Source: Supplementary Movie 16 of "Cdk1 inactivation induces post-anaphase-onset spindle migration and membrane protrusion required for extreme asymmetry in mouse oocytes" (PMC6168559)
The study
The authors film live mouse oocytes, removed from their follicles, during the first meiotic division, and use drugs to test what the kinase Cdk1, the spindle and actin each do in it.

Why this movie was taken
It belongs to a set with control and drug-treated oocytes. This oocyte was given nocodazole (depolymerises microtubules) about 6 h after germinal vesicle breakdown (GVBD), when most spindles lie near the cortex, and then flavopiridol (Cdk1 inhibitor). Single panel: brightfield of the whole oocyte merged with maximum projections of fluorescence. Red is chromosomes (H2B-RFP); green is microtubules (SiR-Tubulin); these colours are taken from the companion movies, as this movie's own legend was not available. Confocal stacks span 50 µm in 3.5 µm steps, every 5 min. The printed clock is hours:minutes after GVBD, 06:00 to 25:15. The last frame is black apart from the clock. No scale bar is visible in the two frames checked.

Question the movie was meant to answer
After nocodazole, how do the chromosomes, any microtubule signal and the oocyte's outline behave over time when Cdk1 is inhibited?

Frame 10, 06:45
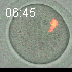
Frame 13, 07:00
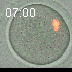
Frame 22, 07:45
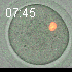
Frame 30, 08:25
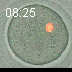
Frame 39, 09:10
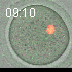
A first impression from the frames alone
Chromosomes cluster about two hours before they begin to expand. Seen: scattered, arm-bearing chromosomes gather into one mass within about 30 min (06:35 to 07:10). The mass then stays compact until about 09:00 before it broadens steadily. Known: Cdk1 inhibition in mitotic cells also makes chromosomes cluster as their surface brush changes. Inference: surface adhesion and loss of condensation may respond to different Cdk1 thresholds or phosphatases, and the long gap exposes two steps that normally overlap. Clustering first would favour one nucleus over many micronuclei even with no spindle to gather the chromosomes.

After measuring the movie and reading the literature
Chromosomes gather first, then swell an hour later
In one filmed mouse egg cell with no spindle, switching off Cdk1 was followed by its loose chromosomes drawing together into one smooth ball within about 35 minutes, keeping that apparent size for a little over an hour, and then slowly swelling into a single nucleus-like body.

First, the limits. One oocyte (1 of 1) with nocodazole plus flavopiridol is on film. Volume, Cdk1 dose, Ki-67, BAF and the nuclear envelope could not be tested, and the one movie that can partly test the long gap (17) speaks against a fixed one.

In that oocyte the chromosomes do two things in order. They first gather. At 06:00-06:30 they form an irregular, arm-bearing patch that fills 0.71 of its convex hull; by 07:15-07:45 a smooth ball fills 0.95, and the hull has roughly halved. The ball keeps its projected size until about 08:30, then grows to more than twice that area over some 15 hours. A flat-then-rising fit beats steady growth at three thresholds. So the first reader saw correctly, but the gap from finished cluster to growth is 75-80 minutes; two hours holds only from the start of clustering. Most red pixels are saturated and the image is a projection; at the highest threshold the late area falls as the signal dims. Fig. 3e agrees with the order.

Lasting clustering did not occur in nocodazole alone (movie 14, 1 of 1): chromosomes spread, gather loosely to a peak fill of 0.81, and spread again. With a spindle present, flavopiridol is followed by compact, rounded chromatin in 4 of 4 movies by eye (Supplementary Fig. 8). Measured fill clearly exceeds the control in movie 20 and most frames of 17, not in 18 (0.82); 15 was not measured. Clustering therefore accompanies Cdk1 inhibition. That it needs no microtubules rests on one oocyte.

This is expected from somatic cells: flavopiridol-induced exit collapses the Ki-67 brush and clusters chromosomes, and chromatin volume steps up when envelope is deposited, although it rises somewhat earlier too. The same dose gives decondensed chromatin in a nuclear structure in mouse oocytes. I infer that the movie shows the ordinary order of M-phase exit. The cause is untested; actin could help.

Distinct Cdk1 thresholds are not supported: one dose cannot separate thresholds from slow later steps. In movie 17 the egg's chromatin seems to swell within about 30 minutes of compacting. That clustering favours a single nucleus fits the one body here, but there is no unclustered case to compare.

The paper shows the sequence in Fig. 3e and says only that chromosomes eventually decondensed. My searches found no paper timing these steps in oocytes, though the key Nature paper could not be opened. What is left as new is the timing in one oocyte: a new case of a known kind.

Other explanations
1) Separate Cdk1 thresholds or phosphatases for adhesion and decondensation (first reader): not tested and not excluded; with one dose (5 uM, which fully blocks GVBD) slow dephosphorylation, envelope building and import explain the delay as well. About 10-15%. 2) Apparent gap only: residual compaction cancels early swelling, or saturation and poor z sampling hide it. Flat area at three thresholds and the Fig. 3e panels argue for a real plateau in outline, but volume is unknown. About 30% that true volume begins rising before 08:10. 3) Actin-driven gathering: actin clusters chromosomes in pig and human oocytes, and cytoplasmic F-actin rises after flavopiridol (Movie 22 legend). Untested; about 15% as main cause. 4) Chance clustering or viewing angle: the control does partly gather (mean fill 0.38 near 09:00 to 0.62 at 12:00-14:00, peak 0.81) before spreading again, so loose gathering alone is not drug-specific; the smooth ball with fill above 0.9 is not matched there. With one oocyte on each side, about 8%. 5) Residual microtubules: no green structure seen in movie 16 or the Fig. 3e spindle row; under 5%.

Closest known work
Nearest opened: PMC8786303 (review): flavopiridol-induced exit collapses the Ki-67 brush and clusters chromosomes, which later decondense; same drug and order, but mitotic human cells. It cites Cuylen-Haering 2020, PMC7666080 (tried, not in the open collection; not read). What is left as new: the order and rough timing in one spindle-free meiosis I oocyte. PMC4418673 (opened): 5 uM flavopiridol at 9 h after GVBD or at MII gives decondensed chromatin in a nuclear structure in mouse oocytes; same end point, fixed after 20 h, spindle present at treatment, no time course. PMC11346515 (opened): RPE1 chromosome volumes, step increase once envelope is deposited; but volume already rises through anaphase there, which does not match a strict plateau. PMC10014578 (opened): actin-driven clustering in pig and human oocytes after envelope breakdown; different stage, and it says mouse oocytes do not form that cluster. Samwer 2017 (DNA cross-bridging) is recalled from memory, searched for, not found: a lead only.

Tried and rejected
Single-line growth from 07:15: rejected in favour of plateau then rise at three thresholds. Repeated frames: none. Nocodazole-only clustering: movie 14 scatters, partly gathers near 12:55, then spreads again. Fixed two-hour gap: rejected; in movie 17 the egg-side chromatin is 35-39 px at 07:00-07:20 and 47-53 px at 07:35-07:45, so swelling can follow within about 30 min, though with few, noisy frames and a spindle. Movie 20 falls from about 100 to 88-90 px by its end and movie 18 is still merging, so neither tests the gap. Movie 18's fill (0.82) does not beat the control, so it supports clustering by eye only. Display saturation prevents a total-intensity or concentration measure.

